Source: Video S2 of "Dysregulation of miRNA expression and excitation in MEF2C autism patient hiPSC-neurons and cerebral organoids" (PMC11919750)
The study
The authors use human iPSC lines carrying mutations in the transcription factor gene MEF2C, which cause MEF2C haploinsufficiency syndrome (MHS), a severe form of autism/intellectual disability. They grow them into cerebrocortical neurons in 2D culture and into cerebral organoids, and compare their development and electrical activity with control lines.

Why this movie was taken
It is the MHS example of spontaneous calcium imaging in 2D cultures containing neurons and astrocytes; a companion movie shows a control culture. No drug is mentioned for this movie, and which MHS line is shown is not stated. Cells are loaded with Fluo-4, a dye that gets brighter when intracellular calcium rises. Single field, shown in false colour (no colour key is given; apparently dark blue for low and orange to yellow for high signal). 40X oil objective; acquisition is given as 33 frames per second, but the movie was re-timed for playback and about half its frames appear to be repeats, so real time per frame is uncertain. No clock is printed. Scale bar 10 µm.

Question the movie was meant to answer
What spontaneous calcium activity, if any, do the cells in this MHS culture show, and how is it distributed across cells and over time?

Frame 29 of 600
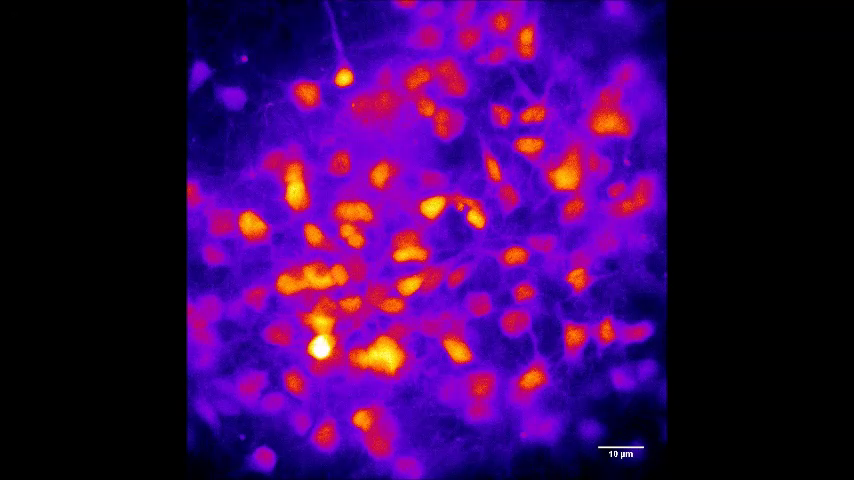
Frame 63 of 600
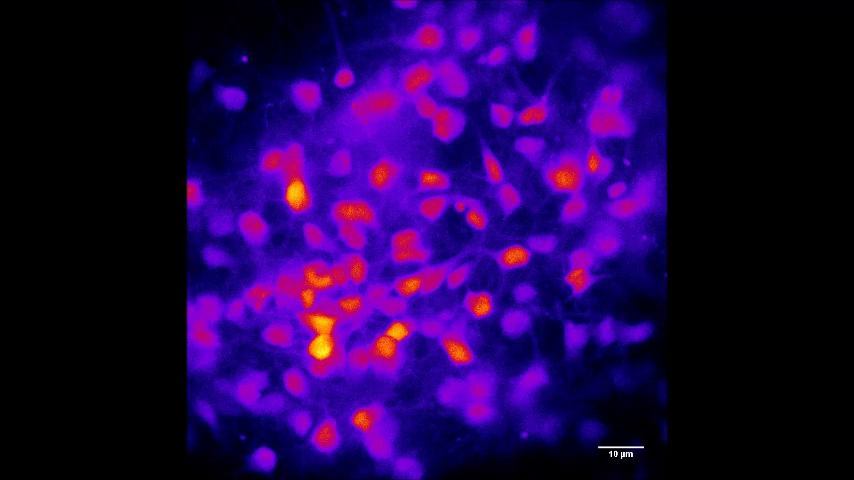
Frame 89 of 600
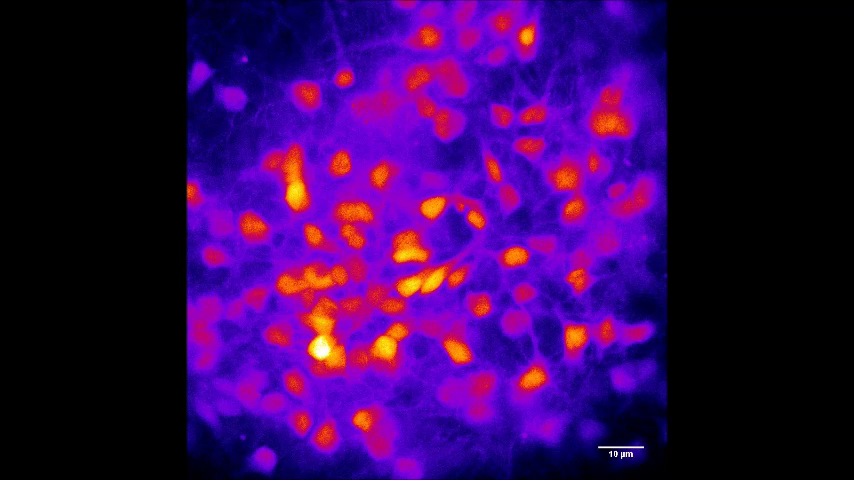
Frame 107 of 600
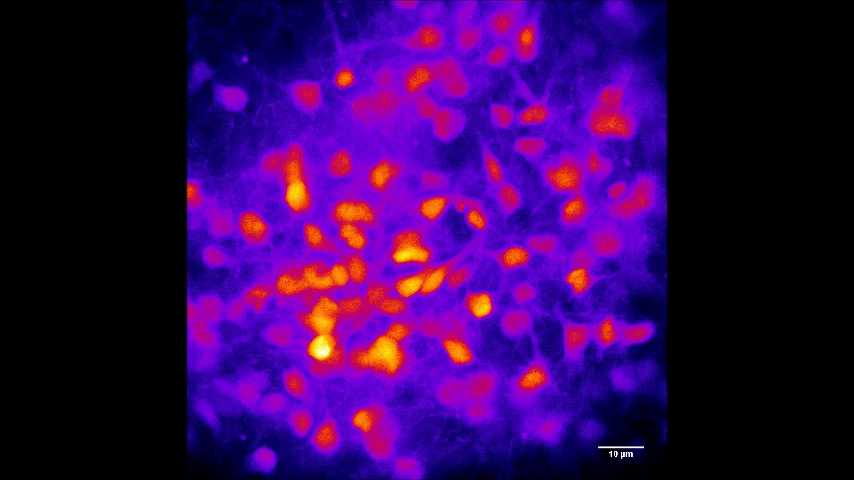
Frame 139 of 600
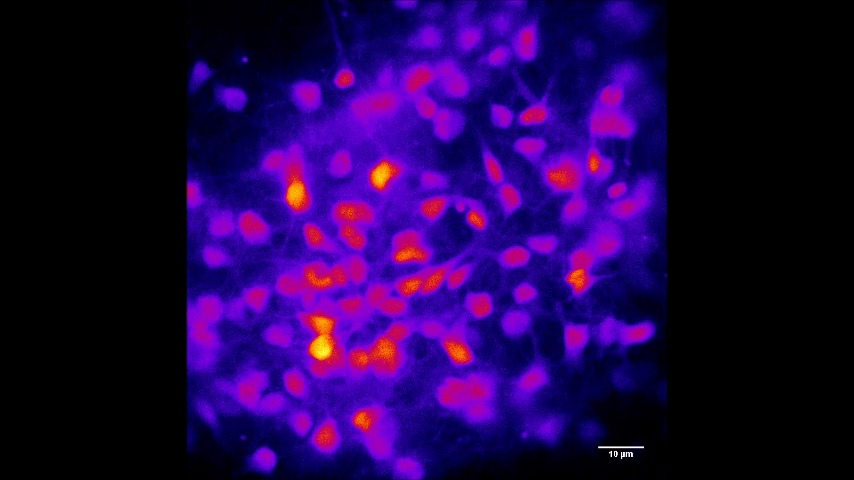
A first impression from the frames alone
This MHS network locks into repeated field-wide calcium bursts that persist while their participants change. Seen: about 27 shared rises, usually 17-29 frames apart, each up within about five frames with no resolved spreading wave. Neighbouring cells alternate between strong and weak responses (387 v 409 v 431), and cells that lead one burst lag or drop out of another. In the kymograph a blurred lower-right region responds only weakly near 292 although the field fires. According to the earlier notes, the companion control field shows no comparable shared burst. Inference: recurrent excitation has several routes to ignition and no single pacemaker. One MHS field cannot establish that MEF2C loss causes this synchrony.

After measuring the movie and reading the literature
Shared bursts continue as many cell bodies fade
In one film of a MEF2C-mutant human neuron culture, 27 field-wide calcium bursts recur with a repeatable timing pattern, while of 47 cell bodies that clearly joined the early bursts only 9 still join at least half of the last ten, and the haze around them, probably fine processes, keeps about a third of its signal.

What cannot be shown comes first: this is one field per genotype, without blockers and with uncertain frame time. It cannot give the mechanism, the ignition point, or a MEF2C effect.

The culture does burst together. There are 27 complete shared rises, 17-29 frames apart, without drift or saturation. In the control film at most 10 of 117 somata start together, barely above chance; here 44 of 97 do. The authors report this synchrony in the video caption and by MEA, and healthy human iPSC cultures can also burst.

The reader's further claim was that leaders and participants change, implying several ignition routes. Participants do change, but chiefly by fading. I corrected my first count, because its noise estimate was too large. With noise from the same epoch, about a third to a half of somata rise by themselves in bursts 1-4, and 7-25% in bursts 18-27. Of 47 early participants, 9 remain regular, 18 occasional and 20 absent. At frames 387, 409 and 431 only about one soma clearly switches.

Changing leaders are not supported. Timing ranks agree between bursts, and all 27 bursts resemble the template of the others. Yet this does not prove one route. The lag grows twofold from 20 to 80% of the rise, exactly as simulated slower rise does and unlike a pure delay. The map survives a regression on rise time, but rise time is measured too noisily for that to settle it. Spike recordings in rat networks do show leaders and repeated routes; this film cannot separate them from kinetics.

What the stills hid is that somata fade more than the haze around them. In a comparison with separate selection bursts, 44 of 51 do so. With half-strength subtraction it is 77 of 93, and the contrast is much smaller: somata keep 26% and rings 38%. Resting soma brightness falls only a tenth. Late difference images show fine processes and rims around dark cell bodies; that the haze is neurites is inferred.

Why they fade is open. Soma events also decline in the control, which suggests light or dye effects. Against this, control somata do not fade more than their haze (0.41 against 0.33 kept; here 0.16 against 0.36). A subtraction artefact and true biological silencing both remain possible. Neuropil bursts distinct from somata are known in mouse striatum; only the progressive fading in this one human field is left as new. In practice, event counts here depend on when in the recording they are taken.

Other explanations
1. Several ignition routes, changing leaders (first reader): about 10%. For: individual somata switch on and off. Against: timing ranks and map repeat, 27/27 bursts resemble the template. A fixed rise-speed pattern could, however, hide changing ignition.
2. One preferred route or entry point: about 25%. For: repeatable map, 12/13 held-out bursts at the 20% level. Against: lag-by-level profile matches slower rise; lag is under a quarter frame; somata show no plane (R2 0.012, p 0.6).
3. True biological fading of somata (adaptation, depolarisation block, less recruitment) while processes keep bursting: about 30%. For: a few somata keep responding under the same light; selective loss absent in the control. Against: control soma events also decline; no electrical record.
4. Subtraction or optical artefact accounts for the selective soma loss: about 20%. For: size depends strongly on the factor (soma keeps 0.26 at 0.5, 0.04 at 1.0), haze mixes depths. Against: same direction at every factor, and in core-shell contrast.
5. Illumination or display flicker causes bursts: under 2%. Against: slow decay, cell-specific rises, processes visible in late difference images.
6. Astrocyte network signal causes bursts: under 5%; cell type of ROIs not identified.

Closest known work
PMC11919750 (source, opened): same synchrony; no onset map or soma/haze comparison found. PMC6338468 (passages opened), nearest for the soma/haze point: field-wide neuropil bursts distinct from, and preceding, somatic signals, attributed to collective spiking in processes; mouse striatal interneurons. Left as new here: progressive fading of somata relative to haze across a burst train, in one human field. PMC3704672 (opened) and PMC11555060 (passages opened): burst leaders and repeated propagation patterns in rat cultures by MEA; same question, but they resolve spikes, which this movie cannot. The latter's reference list names a paper that calcium dyes inhibit Na,K-ATPase (lead only, not read). PMC7581002 (passages opened): healthy-donor human iPSC neuron-astrocyte cultures (mainly 3D) show synchronised rhythmic calcium oscillations blocked by TTX, so synchrony is not specific to MEF2C. PMC5823956 (abstract only): neuropil contamination of ROI traces is a known problem.

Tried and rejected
My earlier statement of at most 5% late participation: withdrawn, noise was inflated by early activity. My earlier claim that the order marks a preferred route: narrowed, slower rise explains the level profile. My earlier statement that shared rundown probably explains the fading: weakened, the control shows no selective soma loss. Drift, saturation, frame repeats: not the cause. Plane wave in somata: none (R2 0.012, p 0.6); haze weak (R2 0.15). Single-cell pacemakers: top two ROIs carry haze-sized rises. Dropout near 292: part of a long decline. S3 ROI statistics: contaminated by the drug label. Real time per frame: not fixed.

